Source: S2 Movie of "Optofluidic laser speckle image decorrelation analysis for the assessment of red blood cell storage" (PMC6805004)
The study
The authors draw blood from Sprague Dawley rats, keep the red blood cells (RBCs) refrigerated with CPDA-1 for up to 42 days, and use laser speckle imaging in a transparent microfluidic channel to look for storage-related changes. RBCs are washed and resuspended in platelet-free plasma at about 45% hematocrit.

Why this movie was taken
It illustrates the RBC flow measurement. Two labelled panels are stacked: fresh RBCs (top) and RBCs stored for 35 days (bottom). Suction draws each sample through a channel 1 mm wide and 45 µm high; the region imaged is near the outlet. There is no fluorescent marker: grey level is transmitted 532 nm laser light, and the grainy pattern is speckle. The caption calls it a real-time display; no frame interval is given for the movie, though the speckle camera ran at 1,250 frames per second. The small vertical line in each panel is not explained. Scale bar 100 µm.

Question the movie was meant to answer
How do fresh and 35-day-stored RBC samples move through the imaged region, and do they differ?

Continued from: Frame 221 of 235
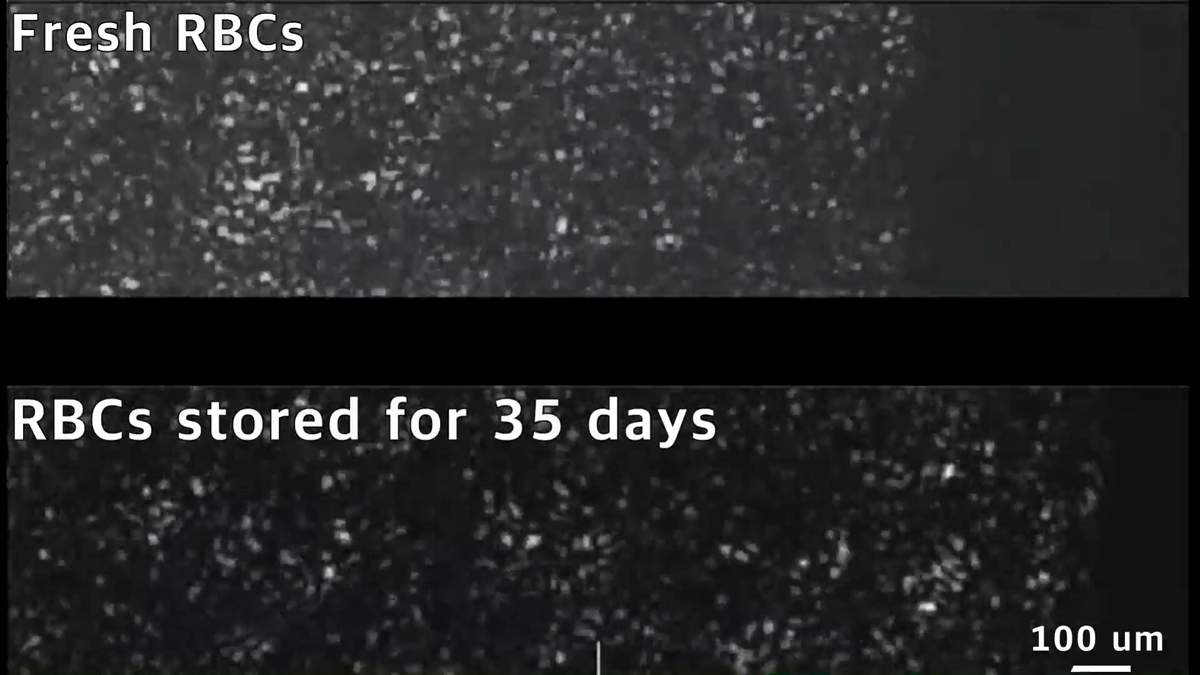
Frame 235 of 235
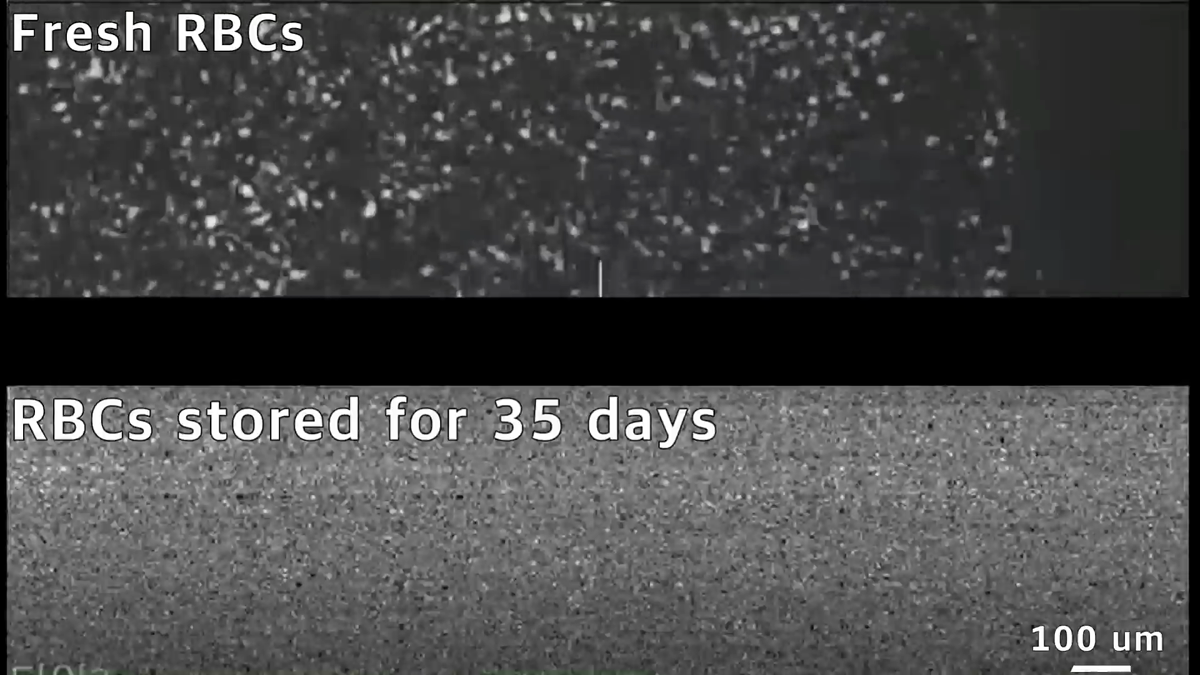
The stored red cells complete nearly the whole imaged stretch without jamming. By two frames before the end their front gains roughly 50 µm, to about 900 µm past its marker line. The fresh front gains about 180 µm over the full interval, but this is still the replay.

The stored cells do not keep a constant pace: they move at nearly 9 µm per frame over the first quarter of the movie and about 6.5 over the last, a loss of about a quarter, whereas the fresh cells slow by only about 10 to 15% over the same depth. This is gentle easing, not plugging, and playback rate could contribute.

The stored cells' apparent replacement by fine, uniform noise in the last frame is almost certainly their recording ending or restarting. The noise covers filled and cell-free channel alike, like the noise at the fresh panel's reset, and a fragment of on-screen text appears with it, so it shows neither lysis nor washout. A brief near-loss of stored grains earlier also reverses within two frames, too fast for cell loss.

Overall, stored cells took about 230 frames to reach a depth the fresh cells reached in about 115. Stiffer cells raising suspension viscosity remain plausible, but one run per sample cannot exclude unequal suction, hematocrit or playback rate.

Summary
Rat red cells at about 45% hematocrit are drawn by suction through a shallow channel, where crowded cells must bend, turn and slide past one another. They scatter the laser into changing speckle, so the grainy region marks the suspension, not individual cells. Both fronts start about 230 µm into view at frame 1. They have clearly separated by frame 33, and the fresh lead is about 300 µm by frame 42. Fresh cells cross their marker line near frame 53 and almost fill the view by frame 114, averaging about 15 µm per frame. Stored cells average about 7.5 µm per frame, cross their line at frames 100 to 105 and nearly fill the view by about frame 230. They creep on without lasting arrest, easing from nearly 9 to about 6.5 µm per frame. The fresh panel holds still from about frame 117, then resets between frames 123 and 124; the stored panel turns to noise at frame 235. Both are almost certainly recording boundaries, not washout or lysis. From frame 135 the fresh panel replays its first pass, grain for grain.

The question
Both samples move as advancing fronts, and stored cells travel at about half the fresh pace. Frames 1 to 114 show this best, before the fresh panel stops updating; frames 129 to 233 add the stored cells' continued creep. Frames 135 to 235 of the fresh panel are a repeat and not a second test.

The movie answers partly. The displayed difference is clear, but its link to storage is not established. Stiffer stored cells could raise suspension viscosity: in other work, human cells stored six weeks perfused narrow capillary networks 27 to 49% more slowly [PMC7804960]. Those capillaries were far tighter than this channel, and deformability is not measured here. One run per sample cannot exclude differences in suction, hematocrit, channel resistance or playback rate. The two panels refresh at different and, for the stored sample, changing rates, so playback speed is a real concern. Without a frame interval, absolute velocities cannot be given.

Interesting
1. Stored cells slow by about a quarter while filling 1.7 mm (frames 1–228), whereas fresh cells slow by only about 10 to 15% over a similar depth (frames 1–112). Smooth easing argues against abrupt plugging, but fits resistance that grows as more viscous suspension fills the channel, or falling suction. I am moderately confident of the slowing and unsure of its cause, because the stored panel also refreshes more often later. Swap samples between channels, log pressure, match hematocrit, and measure viscosity and deformability.

2. Each front remains abrupt over nearly 2 mm, with an edge only about 40 to 80 µm wide throughout. Flow into liquid should spread cells lengthwise because mid-height cells move fastest. The edge may instead be a plasma–air meniscus, making wetting and capillarity part of the resistance. My confidence is low, since faint leading cells could be missed. Image the channel side-on, and compare prefilled with empty channels.

3. Stored grains rearrange while their front shows almost no net advance (frames 39–42). In the companion movie of filled channels, grains also change with almost no net shift between images, and stored grains change more slowly than fresh ones. Cells may be sliding, turning or flickering at the membrane, but slow creep alone also scrambles speckle. My confidence is low to moderate, because light changes, compression and unknown playback rates also matter. Stop the flow and compare speckle decorrelation in raw 1,250 frames-per-second data for fresh, stored and chemically stiffened cells.

